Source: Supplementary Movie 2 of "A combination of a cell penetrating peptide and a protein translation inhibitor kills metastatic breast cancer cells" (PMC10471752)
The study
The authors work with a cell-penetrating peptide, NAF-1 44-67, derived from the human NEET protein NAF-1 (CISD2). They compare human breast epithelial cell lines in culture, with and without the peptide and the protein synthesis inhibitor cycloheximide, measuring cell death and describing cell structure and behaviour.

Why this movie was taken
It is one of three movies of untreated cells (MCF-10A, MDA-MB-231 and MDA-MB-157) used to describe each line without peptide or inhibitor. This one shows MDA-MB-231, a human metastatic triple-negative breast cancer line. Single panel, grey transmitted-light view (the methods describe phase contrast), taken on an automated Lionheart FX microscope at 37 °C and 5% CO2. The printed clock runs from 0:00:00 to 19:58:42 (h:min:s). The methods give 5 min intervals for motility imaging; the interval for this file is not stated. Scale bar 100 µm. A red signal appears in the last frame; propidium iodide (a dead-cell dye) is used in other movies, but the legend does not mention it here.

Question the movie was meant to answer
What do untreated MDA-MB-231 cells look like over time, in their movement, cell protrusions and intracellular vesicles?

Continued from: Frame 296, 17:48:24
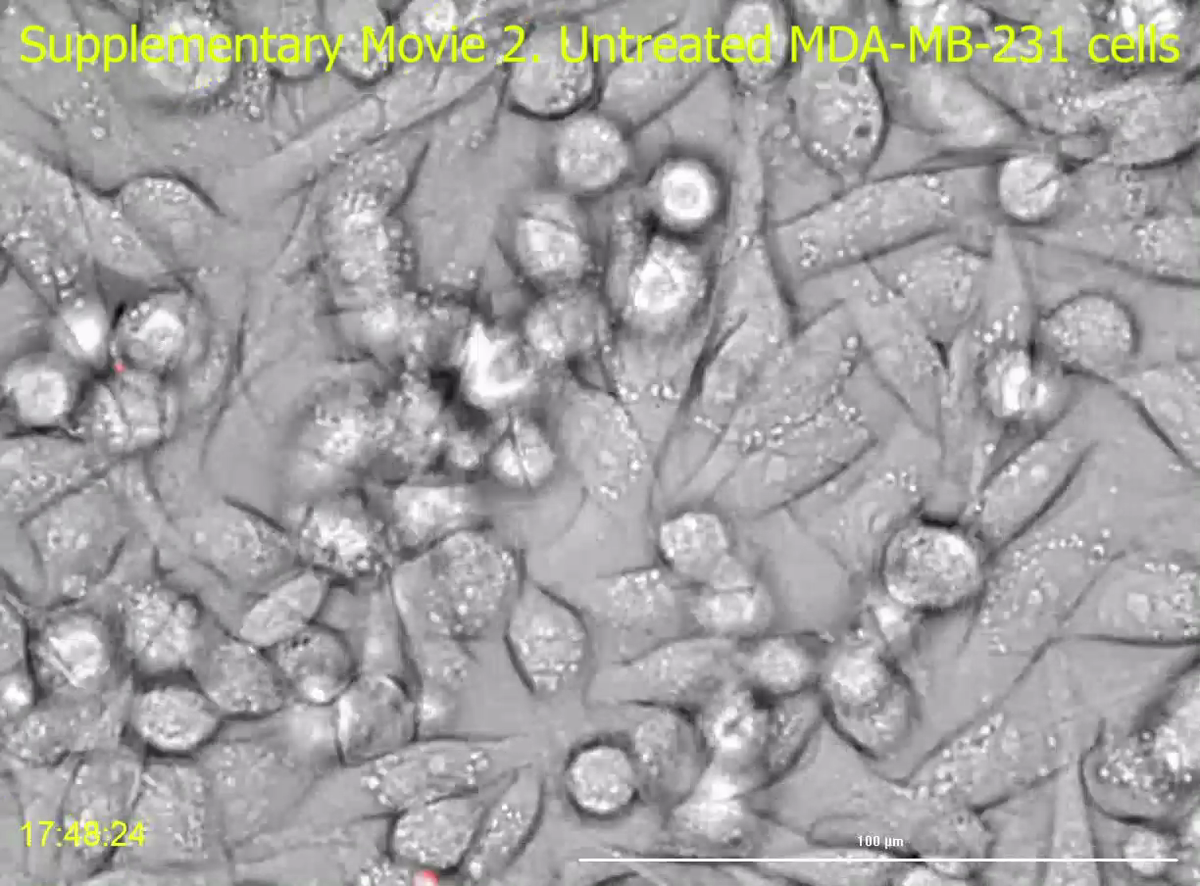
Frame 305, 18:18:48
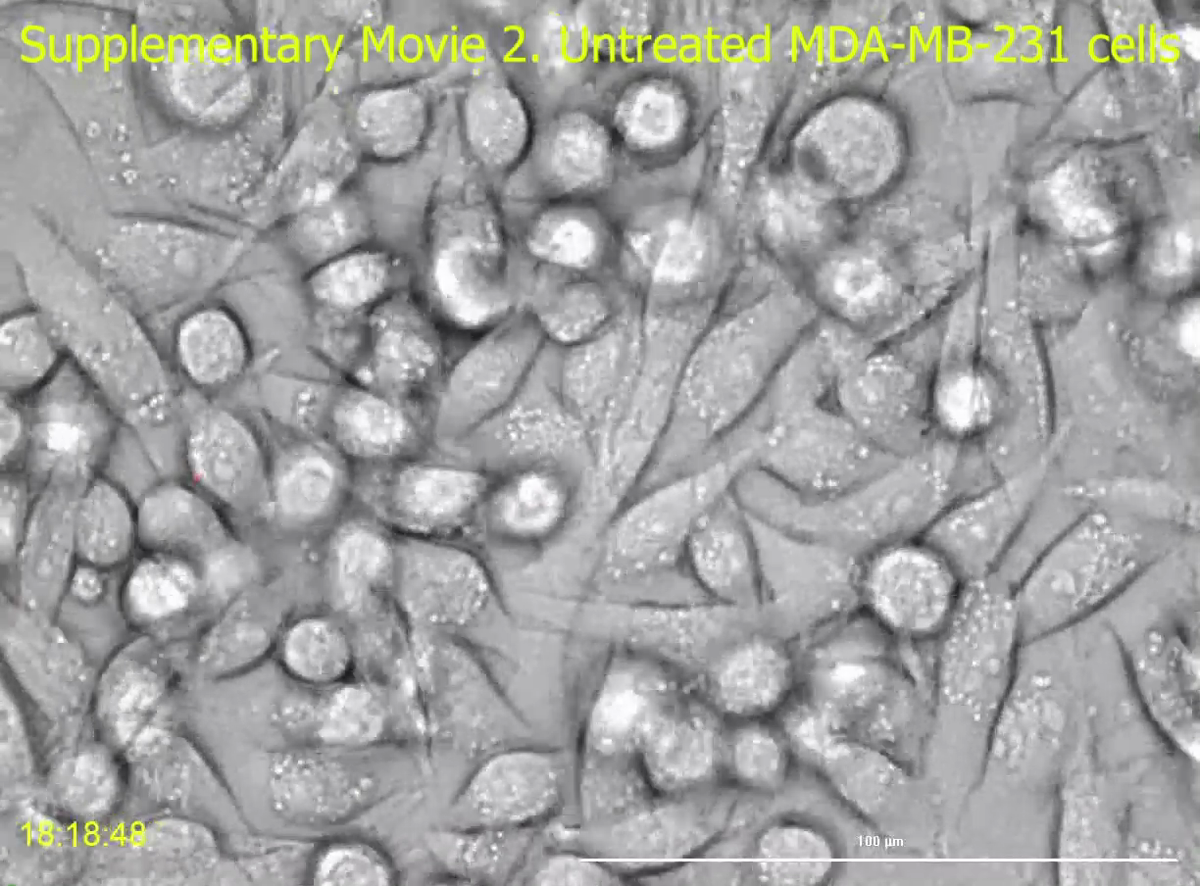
The loosely held MDA-MB-231 cells survive as a mobile upper population: with focus raised at 18:05, most heaped bodies are complete granular spheres. By then about six or seven have linked into a chain below centre, and they remain bunched at 18:18, so some clusters outlast ten minutes. The fluorescent speck shifts roughly 20 µm among the left-hand cells, which supports debris carried along by drift.

In the central heap, a bright crescent borders an elongated granular body from 18:10 to 18:18. The 18:05 focus shows a large sphere overlapping a smaller cell at this spot, so stacking is likelier than engulfment, though cell-in-cell contact remains possible.

Below them, adherent cells still claim substrate. A thin sheet crosses the former gap for about 40 µm by 18:18, probably an actin-driven lamella, and an oval cell beneath the crescent probably lengthens into an oblique spindle. I see no cleavage.

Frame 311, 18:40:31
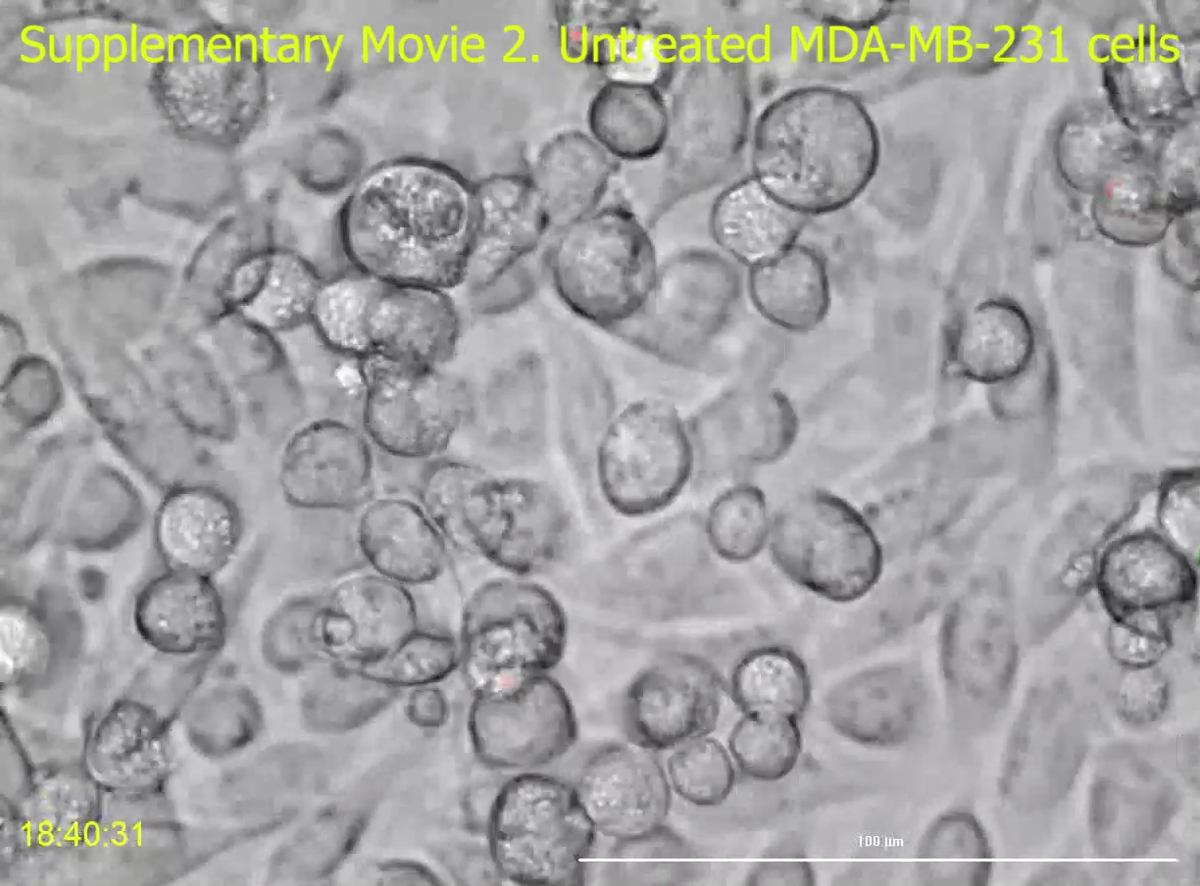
MDA-MB-231 cells keep crossing between spread and rounded states. Left of centre, an angular granular cell withdraws its pointed edge and is a sphere about 15 µm wide by 18:27, fitting adhesion release and cortical actomyosin tightening. Just above it, an adherent cell broadens into a polygon by 18:31, its granules forming an arc around a smooth area, probably the nucleus.

The crescent-bordered body changes most. It becomes ring-like by 18:23, and when focus rises at 18:40 a single sharp outline about 21 µm wide encloses a dark-rimmed, granular interior. A cell-in-cell structure or a large vacuole is therefore more plausible than my last note allowed, although stacking is not excluded.

Most upper spheres have complete outlines at 18:40, again arguing against widespread lysis. The left-hand speck moves with one adherent cell until 18:36, suggesting attached debris. Small fluorescent patches later lie on or between upper cells; if propidium iodide is present, they look more like debris than whole dead nuclei. I see no cleavage.

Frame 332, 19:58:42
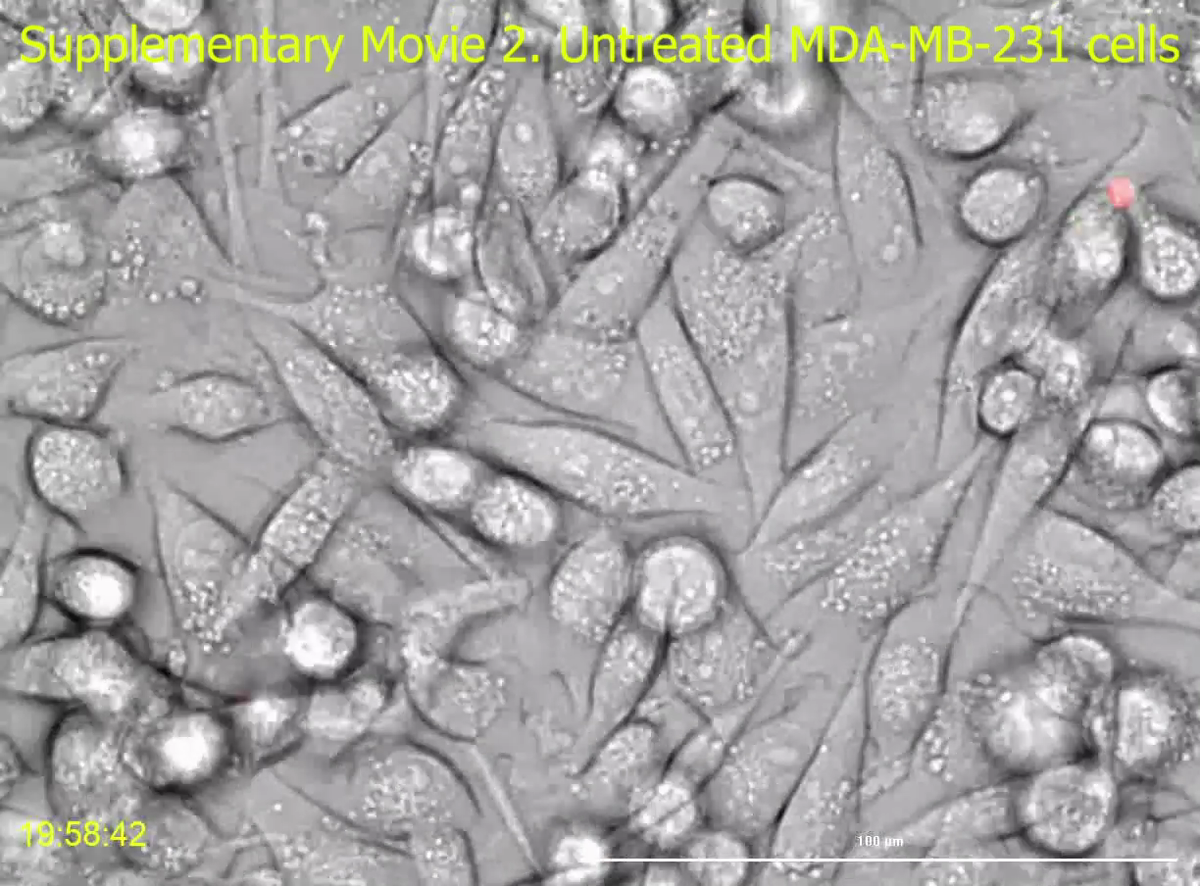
By the end, the untreated MDA-MB-231 culture still combines individual crawling with loose association of rounded cells. Lower focus reveals a dense layer of polarised spindles at 19:58 with tapering tails, fitting sustained integrin traction and rear release; most are granular, but unevenly so. At lower left, an oval cell at 19:45 probably becomes the thin bipolar spindle in its place at 19:58, gaining adhesion within about 13 minutes.

A bright clump, probably the same one throughout, shifts downward from 19:15 and joins rounded cells at lower left, consistent with passive transport. The crescent-bordered body is ring-like at 18:53, then unrecognisable in crowding, so cell-in-cell structure remains unproven.

A few cells probably are dying. One fluorescent body about 5 µm wide moves roughly 17 µm from 19:15 to 19:58, passing a sphere and ending at an elongated cell's tip; slow carriage by crawling cells would fit. When focus rises, a second appears among the rounded cells at lower left, about 5 µm wide at 19:36 and, if it is the same body, nearly 9 µm and intense at 19:50. If propidium iodide is present, that size fits a dead nucleus, while the first could be a condensed nucleus or DNA debris. It is barely visible at 19:58, so lower focus can hide dead cells above, but most spheres at 19:50 carry no signal, which argues against widespread membrane rupture. I see no cleavage.

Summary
MDA-MB-231 cells crawl individually, probably coupling actin-driven protrusion to integrin adhesion and actomyosin-driven rear release. Cells spread or rounded reversibly within the first hour. They also divided: at least ten large smooth spheres, about 15 to 21 µm wide, cleaved into two cells within one or two recording intervals between 1:22 and 9:59 (for example 1:22–1:26, 2:58–3:06, 4:07–4:16 and 9:55–9:59). Other rounded cells only touched and parted, as at 16:25–16:38. By 8:28 many smooth spheres lay over flat cells, and from about 9:00 to 18:18 these loosely held cells formed strings, heaps and chains that kept exchanging partners. Below them, the adherent layer kept crawling. One vesicle-packed cell drew itself into a spindle around 15:38, advanced at its front and shortened its tail by about 30 µm between 16:21 and 16:38; another cell spread into a thin sheet by 16:51. Cells also moved from the layer into the rounded population, as at 17:31–17:44. By 19:58 the field was more crowded with polarised, granular spindles, probably through the divisions plus cells moving in. Fluorescent bodies stayed few and mostly small, with one nucleus-sized body at 19:50, and most cells remained intact.

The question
The movie answers partly. Movement and protrusions are clear in kind: cells migrate individually, with spindle bodies, long tapering processes, broad lamellae and rear retraction (0:00:00, 16:21:33, 19:58:42), while rounded cells mostly look passively carried (8:28:08, 17:26:41). The front of the vesicle-packed spindle advanced roughly 30 to 40 µm in about 40 minutes from 15:55, just under 1 µm per minute; population speed and persistence were not measured, and crowding and focus changes limit tracking. Vesicles are common in untreated cells: many bright granules, around a micrometre or a little larger, often near the nucleus and unevenly distributed between cells (16:21:33, 17:26:41, 19:58:42). In frames focused on the adherent layer, from 10:55 to 19:58, bright-spot density shows no trend, so this looks like a steady baseline. Whether vesicles rose during the first eleven hours cannot be told, because that focal plane was not recorded then. Without labels their identity is unknown. Comparison with the other lines or with peptide treatment needs the other movies.

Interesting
1. Divisions were frequent in the first ten hours, but I recognised none with confidence afterwards. Crowding or nutrient depletion may slow the cycle, or lower focus and heaping may simply hide cleavage. I am confident of the divisions, not of the decline. Fixed-focus z-stacks of cells with a histone reporter, at several densities and with medium renewal, would separate these; LysoTracker and a lipid-droplet dye in the same cells would identify the granules and show whether heavy loads are inherited.

2. Intact rounded cells persist as a loosely cohesive, mobile upper population that exchanges members with the adherent layer. Some are mitotic; others could be anchorage-tolerant cells or cells short of substrate. In other work, untreated MDA-MB-231 cells resisted death in suspension (PMC5431940), so survival without firm attachment is plausible. I am fairly confident that the population exists, but not of its cause. Nuclear and membrane reporters, phospho-histone H3 staining, replating of collected floaters, and varied density or matrix coating would separate these.

3. A body bordered by a bright crescent at 18:10 was ring-like by 18:23 and enclosed by one sharp outline about 21 µm wide at 18:40. A similar large composite sphere lies in the same heap at 17:44, 17:52 and 18:05, which suggests it lasts about an hour. It could be a cell-in-cell structure, a large vacuole or stacking. Confidence is low. Confocal imaging of mixed, differently labelled cells, with ROCK inhibition to test entosis, would decide.

